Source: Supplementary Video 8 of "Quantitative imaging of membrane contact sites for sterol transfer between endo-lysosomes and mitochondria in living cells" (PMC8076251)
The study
The authors use live-cell fluorescence imaging and automated image analysis to study the spatial relationship between late endosomes/lysosomes (endo-lysosomes) and mitochondria in human skin fibroblasts, in connection with cholesterol transport and the endo-lysosomal sterol-binding protein NPC2.

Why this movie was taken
It is one of several zoomed regions from time-lapse recordings made to follow both organelles over time. The cells are fibroblasts from a patient lacking functional NPC2 (NPC2−/−), incubated for 72 h with 100 nM purified bovine NPC2 tagged with Alexa546 (red, marks endo-lysosomes containing the protein), then stained for 30 min with MitoTracker Green (green, mitochondria, which can be elongated or small and round). It is a single two-colour overlay panel from a spinning disk confocal microscope, with cells kept at 37 °C and 5% CO2. Images were acquired every 1 s for 3 min (180 frames). No clock or scale bar is visible in the frames supplied, and the scale of this crop is not stated.

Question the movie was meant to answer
How do the red and green organelles move and position themselves relative to each other over time?

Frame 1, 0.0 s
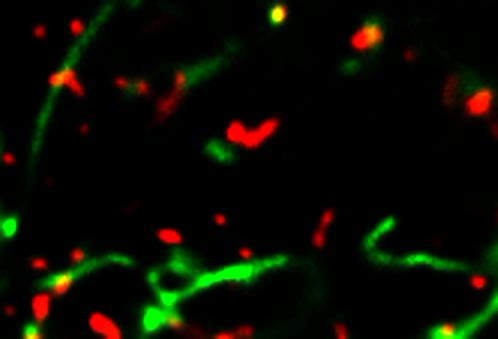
These patient fibroblasts lack their own NPC2, the soluble protein that in healthy cells picks up cholesterol inside late endosomes and lysosomes and passes it to the membrane protein NPC1 for export. Without it, cholesterol builds up in these organelles. Over 72 h the cells have taken up tagged NPC2 from the medium, probably through mannose 6-phosphate receptors, and its signal in discrete bodies shows it has reached endo-lysosomes; whether cholesterol has been cleared cannot be seen here. In other work, some endo-lysosomal cholesterol reaches mitochondria, possibly through membrane contact sites, so the movie asks whether the two organelles meet briefly, stay together or travel together, as motors carry them along microtubules.

At the start, the mitochondria are mixed: long, thin tubules, a thick, branched stretch enclosing a loop, and short or rounded pieces. The endo-lysosomes range from small, separate vesicles to elongated bodies, including a bent one that may be a tubule or several touching vesicles, lying against a short mitochondrion. Several others sit on mitochondrial tubules or at their ends, where the signals overlap, while many lie free in the cytoplasm. Overlap means proximity within the resolution limit, not proven membrane contact, so persistence and shared movement will be the better test.

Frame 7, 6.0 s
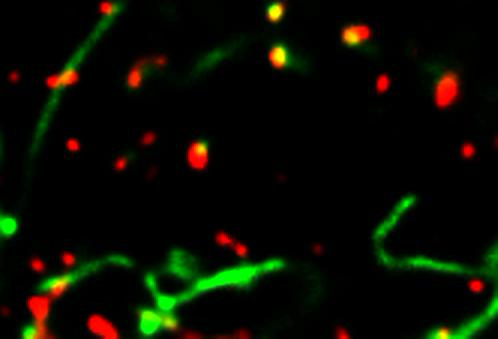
Small mitochondria and endo-lysosomes are travelling as pairs, which makes their association more than a chance overlap. The bent endo-lysosomal body resolves within a second into two, more likely touching neighbours coming apart than one tubule, although fission is possible. From 2 s each part appears paired with a small mitochondrion: one pair goes to join the rounded pair above it, the other goes the opposite way, then slows and becomes compact. In the slowed pair the mitochondrion appears at different sides of the endo-lysosome from second to second. It may swing on a flexible tether, but the two signals seem to be recorded in turn, a fraction of a second apart, so a moving pair looks displaced even if nothing swings. Motors on either organelle could be carrying both. The stretched shape at 2 s may be partly motion blur, and fast jumps make identities less certain.

The branched mitochondrion barely moves, and endo-lysosomes on the long tubules mostly keep their places, while another slides up along a tubule. The hooked mitochondrion straightens and advances its free end without an endo-lysosome at its tip, so mitochondria also remodel on their own.

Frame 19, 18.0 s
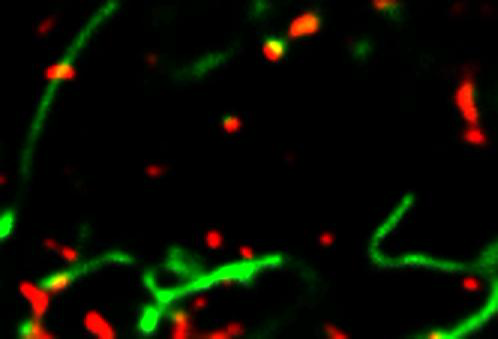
The slowed pair restarts, and its partners stay together while their arrangement changes. At 10 s the endo-lysosome is drawn out with the mitochondrion near its rear; by 12 s a larger endo-lysosome runs ahead with a mitochondrion at its front, leaving a smaller one behind. This could be fission or two touching vesicles parting, and motion blur may add to the stretch. A mitochondrion at both rear and front suggests a flexible tether rather than a fixed tow line. The runner probably reaches the rounded pair above by 14 s, forming a cluster that parts again by 18 s, so meeting need not mean lasting fusion. The vesicle left behind shows a little mitochondrial signal only at 18 s, perhaps a new contact.

Near the edge, the large endo-lysosome lengthens toward a smaller neighbour and touches it, possibly preparing to exchange content. The endo-lysosomes crossing the long mitochondrion stay put, whereas the one at its end leaves. The hooked mitochondrion only wavers, without further advance.

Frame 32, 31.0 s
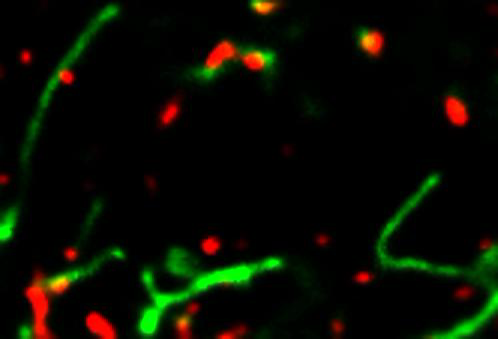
The endo-lysosomes show two behaviours: some keep a mitochondrial partner through long pauses and moves, while others run alone. The rounded pair creeps for about 11 s with its mitochondrion on the same side, then shifts abruptly by 31 s and arrives with its mitochondrion still beside it, so the association survives a jump. The vesicle left behind also keeps its mitochondrial signal until both stretch at 22 s and leave, perhaps toward the rounded pair. A free vesicle crosses the cytoplasm between 24 and 27 s with no detectable mitochondrion, so a partner is not needed for fast, probably motor-driven, transport.

A larger endo-lysosome passes the rounded pair, moves away, then apparently returns by 29 s and lies against a faint mitochondrion. The crossing body on the long tubule loses one part by 27 s; one vesicle stays docked. Near the edge, the large endo-lysosome becomes compact without its neighbour, leaving fusion or separation unresolved. The hooked mitochondrion advances overall despite brief retreats, still without an endo-lysosome at its tip.

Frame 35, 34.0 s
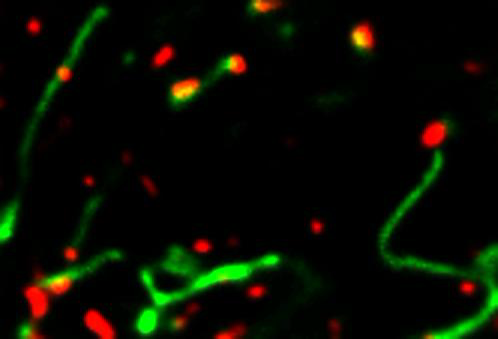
Two endo-lysosomes are now joined by what looks like a single small mitochondrion. The elongated endo-lysosomal body resolves at 32 s into a vesicle beside its rounded neighbour and a second vesicle that has moved off with a mitochondrial strand behind it. At 33 s that vesicle is stretched back toward the neighbour, and by 34 s it is compact, with a thin strand running to the neighbour's mitochondrial signal. Opposing motors may be pulling this mitochondrion out between its partners, though two overlapping mitochondria would look similar. A nearby isolated pair stays together while it moves back and forth. Its mitochondrion seems to change sides within seconds, but it is displaced just when the pair jumps and centred when it pauses, so a delay between recording the two signals explains this at least as well as a swinging tether.

The hooked mitochondrion advances steadily while the large edge endo-lysosome moves toward it, ending just beyond its tip with faint mitochondrial signal on its far side. Growth preceded this approach, so the endo-lysosome did not start it; towing or contact remains unproven. Another vesicle runs from the cluster without a mitochondrion, while the one on the long tubule stays docked.

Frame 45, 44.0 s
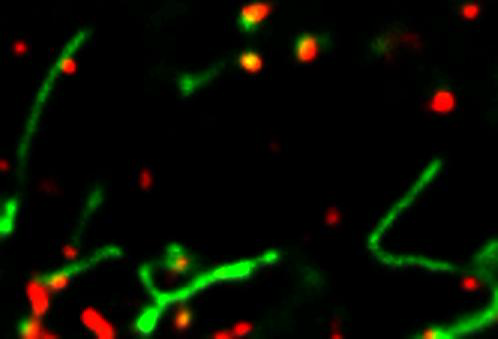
Associations between the two organelles are now seen to break as well as form. The endo-lysosome in the bridged pair stretches toward its rounded neighbour at 37 s, with its mitochondrion at the rear. By 38 s it has left that mitochondrion, which stays behind with a thin tail for the rest of the interval, so the association is releasable. The neighbour keeps its own mitochondrial signal, suggesting that the bridge may have been two overlapping mitochondria. The isolated pair shuttles back and forth, reversing at 38 s, and its partners remain together through the reversal. Mitochondrial signal lies behind at 37 s and again after the reversal. That would fit towing by the endo-lysosome, but a short delay between recording the two signals would look the same.

The hooked mitochondrion's tip meets the large endo-lysosome by 36 s, then recoils and straightens between 39 and 41 s while the endo-lysosome stays put, departing only by 44 s. A released pull could explain this, as could independent retraction. Meanwhile, a free endo-lysosome reaches the mitochondrial loop at 37 s and remains there, probably a new docking.

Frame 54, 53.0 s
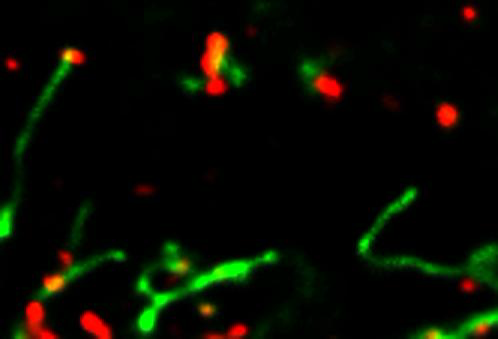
Endo-lysosomes are regrouping around small mitochondria, exchanging neighbours while many contacts persist. The rounded pair moves up to the isolated pair by 46 s; at 47 s it turns back, and by 48 s its endo-lysosomal signal is split or drawn out. At 49 s a compact pair lies at the end of the thin tail of the mitochondrion abandoned at 38 s, possibly a renewed contact. Larger endo-lysosomes then come down from above, and by 53 s a chain of them lies between two mitochondria, one probably that abandoned mitochondrion, though identities are uncertain. The isolated pair's endo-lysosome jumps away at 53 s with its mitochondrion still close behind, so this association survives a fast move.

The long-docked vesicle slides to its tubule's end by 50 s and stretches beyond it at 52 s. By 53 s it is compact at a tip that has pulled back, so "docked" contacts can slide, and the two may be moving together. The hooked mitochondrion also retracts, quickly until 46 s and then slowly, without an endo-lysosome at its tip. That weakens the case for a released pull alone. The vesicle at the loop stays put.

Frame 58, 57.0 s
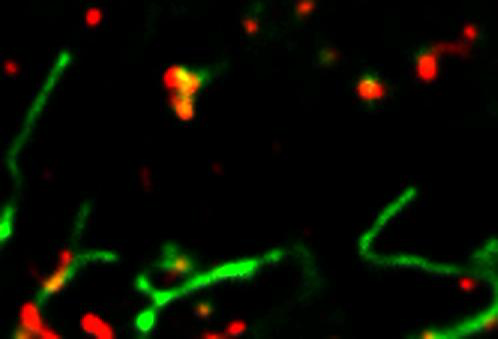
The endo-lysosome cluster gathers its mitochondria in and then moves as a unit. From 53 to 55 s the two flanking mitochondria close in until their signal lies among the vesicles; by 57 s the whole group has shifted, with a mitochondrial strand trailing behind. Several contacts probably share the load, and motors on the vesicles may be towing. The neighbouring pair also stays together as it slows.

Elsewhere a long-lived contact breaks: the vesicle at the long tubule's tip lies just beside it at 55 s and has jumped away by 56 s, while the tip hardly moves. This weakens my suggestion that the two were travelling together.

A large free endo-lysosome starts moving at 55 s with faint mitochondrial signal behind, then reverses at 57 s. The thin strand between it and another vesicle could be a membrane tubule or a fast vesicle blurred by motion. The hooked mitochondrion has stopped retracting, and the loop vesicle stays docked.

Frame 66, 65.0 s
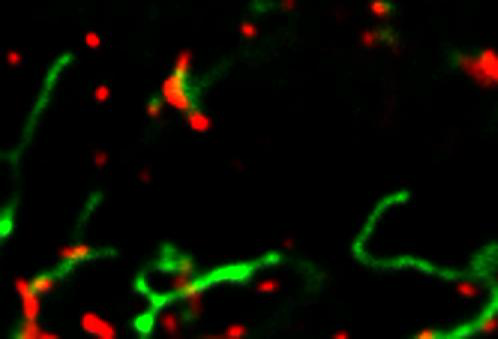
The endo-lysosome cluster rearranges around a mitochondrial partner that never fully leaves it. The mitochondrion bulges to one side at 58 s, nearly separates by 60 s, and rejoins the cluster's apex at 61 s. By 64 s one vesicle has moved off to the side, and at 65 s the vesicles are strung out with mitochondrial signal between them. Several flexible, renewable contacts would allow this, probably under opposing motor pulls.

The smaller pair beside the large endo-lysosome probably makes a fast run to the branched mitochondrion. At 60 s its endo-lysosomal signal is well ahead, with a dim, smeared mitochondrial streak several organelle lengths behind on the same path. So wide a gap is more likely the delay between recording the two signals than a tether. A vesicle reaches the loop at 61–62 s, but its identity is inferred, and no separate mitochondrion can be recognised there, so whether the partner arrived with it is unknown. The large endo-lysosome leaves at 65 s, also with mitochondrial signal on its trailing side.

On the lower tubule, an elongated endo-lysosomal body resolves into two by 58 s, and both stay docked. The hooked mitochondrion mainly bends, still without an endo-lysosome at its tip.

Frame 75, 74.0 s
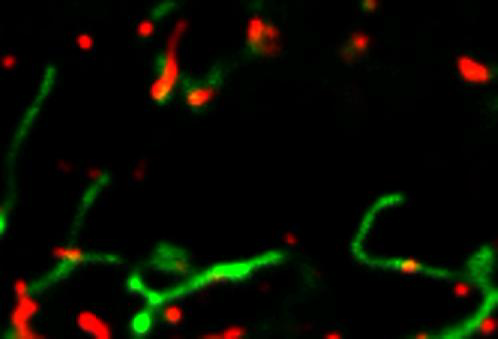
The endo-lysosome cluster splits, and mitochondrial signal goes with both parts. It compacts at 66 s, and by 68 s an elongated endo-lysosomal body has moved away, drawing out a curved mitochondrial strand from its rear as towing would. The strand springs clear by 70 s, its near end now on the vesicle left behind, though some signal stays on the elongated body. The parts touch again at 71–72 s, then separate by 74 s, when the elongated body trails a thin extension, probably a membrane tubule or a smeared vesicle. Whether one mitochondrion divided or two were sorted is unresolved.

A free endo-lysosome crosses to the hooked mitochondrion's bend by 68 s, pauses, then moves along its shaft and overlaps it by 74 s, probably a new contact. Elsewhere a short mitochondrion extends its tip to a dim vesicle. On the lower tubule, one docked endo-lysosome leaves at 72 s for neighbouring endo-lysosomes, while the one at the branch point stays. The mitochondrial loop looks open at 74 s, from fission or a shift out of focus.

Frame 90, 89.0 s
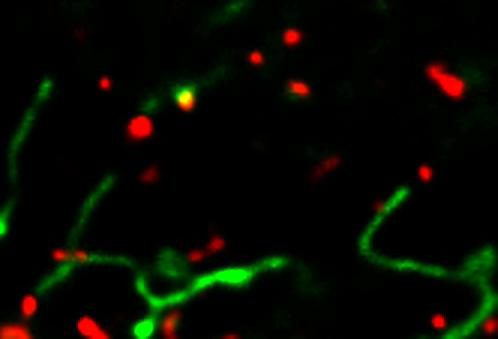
The endo-lysosome cluster parts, reassembles and parts again, with mitochondrial signal on both sides each time. The elongated body stands apart until 76 s; by 77 s large endo-lysosomes are back against the vesicle left behind, and at 79 s mitochondrial signal bridges them. At 84–87 s a small mitochondrial piece caps the larger body's far side, a position it holds for several seconds. By 89 s that body has moved off again, with a little mitochondrial signal between it and the others. Several contacts, made and lost in turn, would allow this. Motors on the body may pull a piece along, but the signal behind it does not prove that. The vesicle left behind keeps its strongly overlapping mitochondrion.

Below, the lower tubule's side branch lengthens and reaches the branched mitochondrion's arm; they look continuous from 86 s. This could be fusion, but matrix mixing is not shown. The endo-lysosomes at the tubule's branch point stay docked, now resolved as two.

Contact at the hooked mitochondrion was brief: its endo-lysosome is off the shaft by 79 s, perhaps becoming the free one beyond the straightening tip. Another vesicle leaves the thick mitochondrion between 84 and 86 s.

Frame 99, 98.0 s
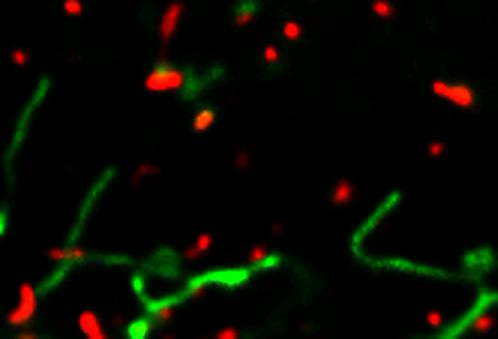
A small mitochondrion in the cluster appears to change endo-lysosomal partners. The large endo-lysosome that had moved off stretches back toward the pair at 92 s and by 94 s lies against the mitochondrion, whose dim extension has stayed nearby. The smaller endo-lysosome sits to the side but still overlaps mitochondrial signal, so it may have taken a fragment with it. The fast step makes these identities inferred. At 98 s a thin endo-lysosomal extension links the large body to an elongated one, probably drawn out by motors, although arrival and departure look alike here.

Another pair reverses direction, with mitochondrial signal on its trailing side at 92 s and again at 96 s. Its partners therefore stay together through the reversal, but because the two signals seem to be recorded in turn, this does not tell us which organelle pulls. A faint endo-lysosome slides toward the hooked mitochondrion's tip and back, so contact there can recur.

The lower tubule's docked endo-lysosomes stay put. Its side branch is separated from the branched mitochondrion's arm by 98 s, weakening my fusion reading: they may only have touched, or fused briefly and divided.

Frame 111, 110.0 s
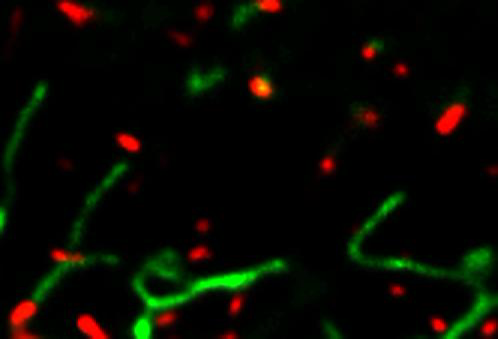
The small mitochondrion that seemed to have changed partners is left behind, while both endo-lysosomes leave with mitochondrial signal of their own. At 100 s a signal-free vesicle lies near the large body, perhaps split from it. By 102 s the large body has sped off, smeared, and mitochondrial signal is strung out between it and the stranded piece, as a pulled-out connection would be, though the two signals seem to be recorded in turn and a fast run exaggerates such a gap. The abandoned mitochondrion then stays almost in place, so the exchange was short-lived. The smaller pair moves away more slowly with its mitochondrion still beside it. The free vesicle stops just beyond the tip of the lower tubule's upper arm without mitochondrial overlap.

Above the hooked mitochondrion, a vesicle stretches at 104 s, and by 110 s two lie apart with a thin thread between, one beside mitochondrial signal. Motor-driven tubulation and fission could explain this. In another pair the endo-lysosome pulls clear at 108 s, and a vesicle is back against the mitochondrion by 110 s, probably re-contact.

The lower tubule's side branch retracts, its branch-point endo-lysosomes still docked. The mitochondrial loop looks closed again, so its earlier opening was probably a focus shift.

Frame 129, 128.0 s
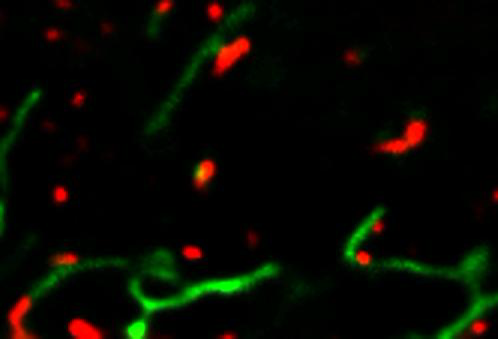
The mitochondrion that had been left behind is linked to an endo-lysosome again. A large endo-lysosome carrying mitochondrial signal comes in from above at 113 s, and by 116 s a dim strand runs from it to the stranded piece. The link persists, and by 128 s it is one straight tubule with endo-lysosomes along its side. Motors on the endo-lysosome may have drawn the mitochondrion out, or it may have fused with the piece they carried. The smaller pair stays together and moves off.

A separate mitochondrial rod comes in at 110–111 s and meets the branched mitochondrion's far tip at 112 s. The two look continuous until about 114 s; then the rod shortens and fades by 117 s. Brief fusion or end-to-end contact would both fit, and the rod may leave the focal plane. No endo-lysosome sits at the junction.

On the lower tubule, the upper arm curls from 113 s and is gone by about 125 s. A vesicle comes beside it only at 121–123 s, after the curling began. The arm may have retracted, broken up or left focus. The side branch again reaches the loop, and the branch-point endo-lysosomes stay docked.

An endo-lysosome reaches the hooked mitochondrion's bend at 113 s and stays at least 15 s. At 128 s another lies on its shortened arm; dimming beside the bend could be early fission or focus.

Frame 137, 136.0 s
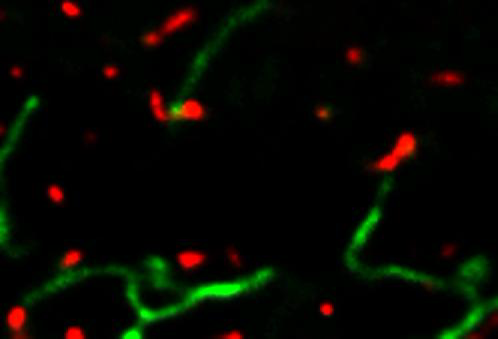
Endo-lysosomes are using the dim upper mitochondrion's length as a path, then gathering at its end. The large endo-lysosome shifts from beside its upper part almost to its lower tip between 128 and 129 s, then slows, while a smaller one drifts up the same tubule from 129 s. Opposite directions on a shared path suggest opposing motors on adjacent microtubules. By 133 s a smaller vesicle lies beyond the large one, either fission or a new arrival, and by 135–136 s the mitochondrial tip is held between two endo-lysosomes.

The long-lived small pair finally separates. Its endo-lysosome stretches away at 129 s with the mitochondrion at its rear, then probably joins the vesicle near the mitochondrial loop, leaving a faint mitochondrial spot behind.

Both endo-lysosomes leave the hooked mitochondrion by 131 s. Its shaft is now continuous, so the dimming I noted was not fission. From 133 s its tip advances, and by 135 s a thin extension nearly reaches the large endo-lysosome pair, which could be pulling it, although independent growth is possible.

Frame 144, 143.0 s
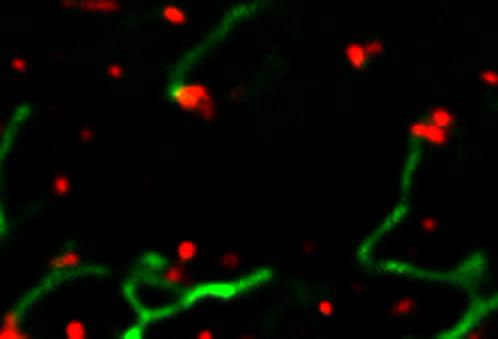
The hooked mitochondrion now behaves as if an endo-lysosome cluster is pulling it out, the strongest sign of towing at its tip so far. Its thin extension overlaps the lower vesicle at 137 s. The contact is not unbroken: at 139 s the cluster moves off and the dim extension ends short of it. From 140 s the extension reaches the cluster again, and as the cluster shifts farther away it keeps up, brightening and straightening by 142–143 s with its tip still at the cluster and a kink where it joins the thicker shaft. Mitochondrial contents have probably flowed into it. A third endo-lysosome joins the cluster meanwhile. Because the extension catches up after a gap, mitochondrial motors could also drive the growth.

The upper mitochondrion's tip stays attached as its endo-lysosomes bunch up, swing beneath it and end on its other side by 143 s; tip and cluster also move back together.

By contrast, a small pair stretches at 137 s with its mitochondrion trailing, then leaves it behind by 138 s. The lower tubule also separates from the loop at 138 s without an evident endo-lysosome at the break, so either fission or a lost contact is possible. A vesicle near the loop resolves into two by 143 s, one against the loop.

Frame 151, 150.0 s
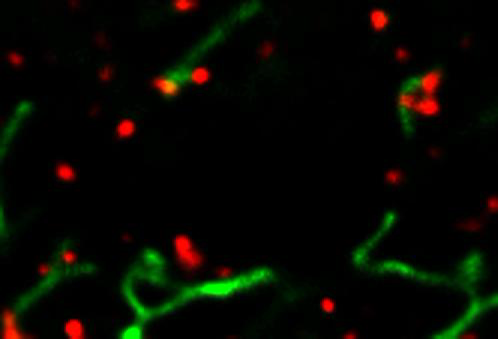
The hooked mitochondrion divides, and the endo-lysosome cluster carries off its tip. By 145 s a gap opens where the thin extension met the thicker shaft, just after the cluster had eased back slightly toward the shaft, so a simple snap under tension is less likely. In other cells, pulling a thin tail from a mitochondrion leads to its separation by the Drp1 fission machinery (PMC10998583), which would fit here. The stump's tip draws back a little and then stays put, while the detached piece moves away with the cluster and curls among its vesicles, strengthening the case for towing. Small endo-lysosomes pass near the site at 143–144 s without visibly touching it; one lies in the gap only from 146 s. In other cells the ER recruits lysosomes to division sites (PMC8429648), but here none was clearly in contact first.

The upper mitochondrion's tip is drawn into a thin neck at 144 s. By 145 s its endo-lysosome has left, accompanied for about 2 s by a small mitochondrial signal. It returns, and by 150 s endo-lysosomes flank the tip again; whether the mitochondrial fragment has refused is unclear.

Near the loop, an endo-lysosome repeatedly stretches to the thick mitochondrion and withdraws, suggesting brief contacts.

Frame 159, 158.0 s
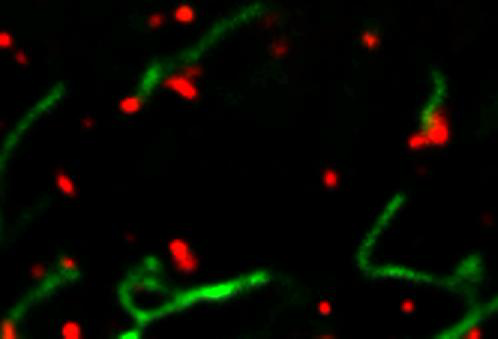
The upper mitochondrion keeps contact with its endo-lysosomes while they regroup. A free vesicle reaches its tip at 151 s, and the group compacts by 154 s. At 155 s a curved endo-lysosomal body holds tip signal along its side. By 158 s the tip points outward with one vesicle at its end while a larger body sits to the side, so motors on the leading vesicle may be drawing it out.

The fragment cut from the hooked mitochondrion remains with its cluster for the whole interval, shifting from one side to below and then above. By 158 s it stretches out well behind the cluster as this moves back toward the stump, as towing would produce. The vesicle in the break has left by 153 s, so its stay there was brief. The stump's arm lengthens by about half by 155 s without it, then eases back, and the left tubule grows from 154 s, neither with an endo-lysosome at its tip: probably growth by mitochondrial motors or on moving microtubules.

Endo-lysosomes slide along the hooked mitochondrion's base, and the one near the loop reaches the thick mitochondrion, then withdraws by 157 s.

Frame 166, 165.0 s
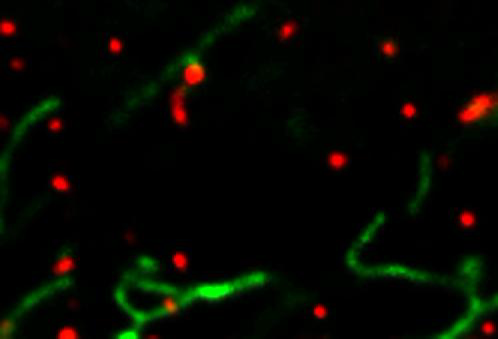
The fragment cut from the hooked mitochondrion is finally released by the endo-lysosomes that carried it, so even this long association can end. Between 158 and 160 s the fragment slides through the cluster, and by 161 s its end comes close to the stump's tip, with a small gap remaining. By 162 s it reaches the other way again, held by one end. At 163 s the vesicles pull aside while a mitochondrial spur still points at them, perhaps a tether being stretched. By 164 s they have sped off and the fragment is left behind, slightly displaced. Faint mitochondrial signal beside them could be a torn-off piece or another mitochondrion there. The stump's arm retracts meanwhile, without rejoining it.

The upper mitochondrion's endo-lysosome leaves its tip by 160 s. A large one then overlaps mid-tubule while the far segment bends, straightens and dims, perhaps from focus.

Near the loop, the stretching endo-lysosomal body separates into two by 163 s; one stays on the mitochondrion, so probing has led to docking. Another vesicle runs past a small, nearly stationary pair without a mitochondrion.

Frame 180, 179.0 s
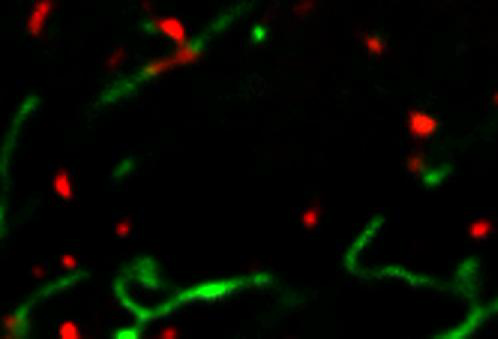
The fragment cut from the hooked mitochondrion gains a new endo-lysosomal partner and briefly re-contacts its parent. A vesicle reaches its upper end at 167 s, and by 170 s it is bunched up with a dim endo-lysosome on it. At 172 s it overlaps the stump's arm, forming one smooth tubule by 174 s with the endo-lysosome at its far tip; by 175 s a gap has opened again, so the contact lasted about 3 s. The fragment then shortens and rounds up, still beside an endo-lysosome. Transient "kiss-and-run" fusion, known in other cells (PMC3359327), would fit, but so would sliding contact without matrix mixing.

A small round mitochondrion has been moving about near a free, nearly stationary endo-lysosome without touching it. From about 172 s it travels away alone, reaching the endo-lysosomes of the upper mitochondrion by 177 s, so a small mitochondrion needs no endo-lysosomal tow. The upper mitochondrion's endo-lysosomes leave by 170 s, return by 174 s and stretch along it by 179 s.

The vesicle docked near the loop leaves by about 172 s, so that docking was short. The loop's upper arm then curls up and may have detached. Overall, contacts recur, sometimes accompany shared travel, and remain reversible.

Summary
In these NPC2-deficient fibroblasts, endo-lysosomes carrying the supplied NPC2 move in runs, pauses and reversals, probably driven by microtubule motors. The large mitochondria mostly hold position while bending, growing and retracting. Small mitochondria often travel with endo-lysosomes: pairs move together from 2 s and stay together through reversals. In moving pairs the mitochondrial signal tends to lie behind, by roughly 0.4 of each one-second step in the pairs followed. The two signals were apparently recorded in turn, so neither this trailing nor quick side-changing proves towing or a flexible tether. Partners separate at 38 s, and clusters regroup around mitochondria at 53–65 s and split at 68–74 s. A mitochondrion left behind at 102 s is linked to an endo-lysosome again by 116 s. Endo-lysosomes also dock on tubules, some for tens of seconds, as at the lower tubule's branch point. From 136 to 143 s, the hooked mitochondrion extends alongside an endo-lysosome cluster, with a brief gap at 139 s. It divides by 145 s, and the cluster carries the fragment until about 164 s. The fragment then gains a new partner and briefly re-contacts its parent at 172–174 s.

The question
The movie answers this partly. Endo-lysosomes and mitochondria meet repeatedly, and their contacts range from brief touches to long docking and shared travel. Paired movement (2–31 s), shared reversals (33–38 s) and carriage of the fragment (150–162 s) argue against chance overlap alone. Separation at 38, 56 and 164 s shows that associations are reversible. Neither organelle needs the other to move: endo-lysosomes run alone at 24–27 s, mitochondrial tips grow without them at 18–31 s and 150–158 s, and a small mitochondrion travels alone from about 172 s. Which organelle pulls the other is not resolved. Light microscopy cannot prove membrane contact, fast jumps make some identities uncertain, and the movie shows neither cholesterol transfer nor a comparison without NPC2.

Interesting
The hooked mitochondrion divides where its thin extension meets the thicker shaft (143–145 s), after apparent pulling by endo-lysosomes. In other cells, tension draws out a thin tail that is then cut off with the help of Drp1 and the ER (PMC10998583), so the cluster may supply such a force. The division and the fragment's later transport are fairly secure; the cause is not. Imaging Drp1, ER and microtubules together, with Drp1 or motor inhibition, would test this.

The fragment forms one smooth tubule with its parent at 174 s and is separate by 175 s. A rod likewise joins the branched mitochondrion's tip at 112–114 s. These could be kiss-and-run fusions that exchange contents, but overlap is equally possible. Matrix-targeted photoactivatable GFP would show whether contents mix.

Endo-lysosomal bodies stretch into thin threads or resolve into separate vesicles (98 s, 104–110 s). Motor-driven tubulation and fission could recycle membrane or export cholesterol. I have moderate confidence in the stretching but low confidence in fission, because touching vesicles and motion blur can look alike. Faster super-resolution imaging with both channels recorded simultaneously and a membrane marker such as LAMP1, with and without NPC2, would help.

